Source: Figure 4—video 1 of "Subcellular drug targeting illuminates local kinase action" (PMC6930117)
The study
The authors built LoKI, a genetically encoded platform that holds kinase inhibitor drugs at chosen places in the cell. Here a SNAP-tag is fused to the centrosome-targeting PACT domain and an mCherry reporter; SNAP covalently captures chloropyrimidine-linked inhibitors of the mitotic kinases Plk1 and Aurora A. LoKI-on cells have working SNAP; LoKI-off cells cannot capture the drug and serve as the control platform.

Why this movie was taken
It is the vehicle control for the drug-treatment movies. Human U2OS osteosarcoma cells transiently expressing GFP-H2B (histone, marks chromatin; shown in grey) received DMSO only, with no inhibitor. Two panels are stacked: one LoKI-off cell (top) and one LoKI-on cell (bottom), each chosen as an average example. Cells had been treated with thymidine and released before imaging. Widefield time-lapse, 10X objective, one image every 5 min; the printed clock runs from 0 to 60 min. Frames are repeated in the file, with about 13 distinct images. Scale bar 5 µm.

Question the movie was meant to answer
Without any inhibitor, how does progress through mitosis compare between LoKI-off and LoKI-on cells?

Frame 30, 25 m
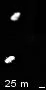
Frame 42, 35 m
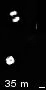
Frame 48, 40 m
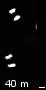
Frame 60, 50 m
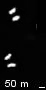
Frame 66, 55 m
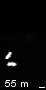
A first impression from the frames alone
The spindle apparently tips out of the image plane and returns to nearly the same in-plane direction within 10 min. Seen: an edge-on bar becomes a rosette, then two separated bars. The rosette diameter roughly matches the bar length, and the combined chromatin centre moves only about 1 µm per interval, so this is probably the same cell pivoting in place. The line joining the sisters at 40 min lies within roughly 10° of the normal to the 30 min plate. Inference: free tumbling would be likely to lose the in-plane direction, whereas rocking about the plate's long axis would keep it. The plate had already rocked in-plane, tilting further up to 25 min and partly back by 30 min. One-sided or fluctuating cortical pulling, or a rounded cell rolling against a tether, could explain this. Known: Plk1 and dynein/NuMA/LGN control spindle orientation in human cells, and PACT docks protein at the spindle poles, so orientation instability in a drug-free cell matters as a baseline.

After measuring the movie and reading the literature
Round chromatin is probably anaphase starting, not tipping
In one drug-free human cell the chromosome plate looks round for a single frame before becoming two bars, and this is better explained by the first moments of ordinary chromosome separation seen from the side than by the whole spindle tipping over and back, although one low-resolution image cannot prove it.

The decisive test, a z-stack, a centromere marker or faster frames, does not exist for this movie. This is a judgement on one frame of one cell.

The reader described the images correctly. In the LoKI-on cell an edge-on metaphase plate at 30 min becomes one round body at 35 min and two bars at 40 min. The aspect ratio falls from 2.21 to 1.19, and the later sister axis (110°) lies about 2° from the normal to the earlier plate (112°). The hole is two pixels near 180 in a clipped image.

The tipping interpretation is not supported. The spindle would have to swing far out of plane within five minutes, then return to the same axis, enter anaphase and part its sisters by 7.7 µm in the next five. Across five U2OS cells, 0 of 23 other bar-to-bar metaphase intervals show a plate turning round.

Anaphase onset needs no swing. Centromeres part first while long arms, mostly at the plate's edge, trail: electron microscopy of human cells gives 3.11 µm between kinetochores but about 1 µm between chromosome-1 telomeres. Projected and blurred at this pixel size, such a plate can give one body with aspect ratio 1.19 and a dim centre, much like the frame. Its length along the plate shrinks in order, 10.2, 8.3, about 7 px, as in the LoKI-off cell. A free two-bar fit finds axis 108° and gap 2.6 px. The wild-type fibroblast at anaphase onset is also a single body, aspect ratio 1.33.

Several results go the other way. Only 1 of 6 other anaphases was caught as a merged body, none of them U2OS, and that one has a visible notch. A disc fits this frame equally well (12.7 vs 12.6), pasted later sisters fit worse, and a modelled 60° tilt is also round. The Gravin-knockout fibroblast plate is round in 4 of 11 metaphase frames, so tilting may occur in cultured cells. The preference for anaphase therefore rests on timing, the kept axis and the base rate. I put it at 82%, large tipping at 8%, modest tilt plus anaphase at 8%.

The paper's figure shows what seems to be the same cell, rotated, and omits 35 min. Its DMSO comparisons of duration and spindle class are not significant, but tilt was never measured. A platform effect is untested. If this reading is right, nothing biological is new; coarse, five-minute sampling can make anaphase onset resemble a rotated plate.

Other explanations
1. SPINDLE OR CELL TIPS FAR OUT OF PLANE (50-90°) AND RETURNS, about 8%.
For: disc fit as good as two bars; modelled 60-90° tilt gives a round body; known rings and discs in Fig 4-video 2 have similar size, about 7-8.8 px.
Against: it needs a large swing within 5 min, then the return, anaphase onset and 7.7 µm of in-plane separation within 5 more, on the same axis. Separation then stays 8.8-9.3 px with no foreshortening. 0 of 23 other U2OS intervals show it.
2. MODEST TILT PLUS ANAPHASE ONSET, about 8%. It cannot be excluded from one focal plane. The Gravin-KO MEF broadens and narrows during metaphase (4 of 11 frames below 1.4), which may be tilt, but that is one mouse cell of another genotype.
3. DISORGANISED PLATE, ANOTHER OBJECT OR EDITING FAULT, about 2%. Centre continuity and the figure's matching 30 and 40 min panels argue against it.
4. LoKI PLATFORM EFFECT as cause of 1 or 2: untested; one cell and no SNAP-free control. The paper's DMSO duration and spindle-class comparisons are not significant, but neither measures tilt.

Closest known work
Nearest: PMC11346515 (opened by passages), volume EM of human RPE1 mitosis. Same: earliest-anaphase geometry, kinetochores 3.11 µm apart with chromosome-1 telomeres still about 1 µm apart, large chromosomes at the rim. Differs: fixed RPE1, not live low-resolution U2OS. Nothing biological is left as new if this reading is right; only the warning that this stage can look like an end-on plate at 10X.
PMC6240335 (opened by passages): Plk1 inhibition tilts RPE1 metaphase spindles; most controls have poles within about 1 µm in z. Differs: fixed cells, drug, no tip and return. A 50-90° tip and return in a drug-free cell would be left as new if rival 1 were true.
PMC4949487 (opened by passages): mean HeLa anaphase spindle tilt 5.5-9.7° depending on adhesion; far smaller angles.
PMC6930117 (source, opened): not reported.
Seen only as listings: PMC12193269, PMC7758162, PMC3688943.

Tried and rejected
- Brightness as an end-on test: rejected, the display clips and its gain is unknown.
- Shape fitting: two bars 12.6 vs disc 12.7; scanning the axis gives minima near both 20° and 100°. No decision.
- Pasted 40 min sisters 19.7 vs disc 14.1: counts against anaphase, given little weight because those sisters are more compact and the disc model was freer.
- Projected 3D model: earliest anaphase fits at gain 2.0, but so does a 60° tilt; at lower gain the match is poorer. Shows anaphase is sufficient, not that it is the cause.
- Dip direction: unstable.
- Size: a disc should match the 10.2 px plate and is 8.3, but known rings/discs are also smaller than the later bars.
- A check calipers on the Fig 4-video 2 bottom cell included the clock; redone in a check. Its main-movie row labels run 5 min late; checks are right.
- Searches showed no large tip-and-return in titles and openings.

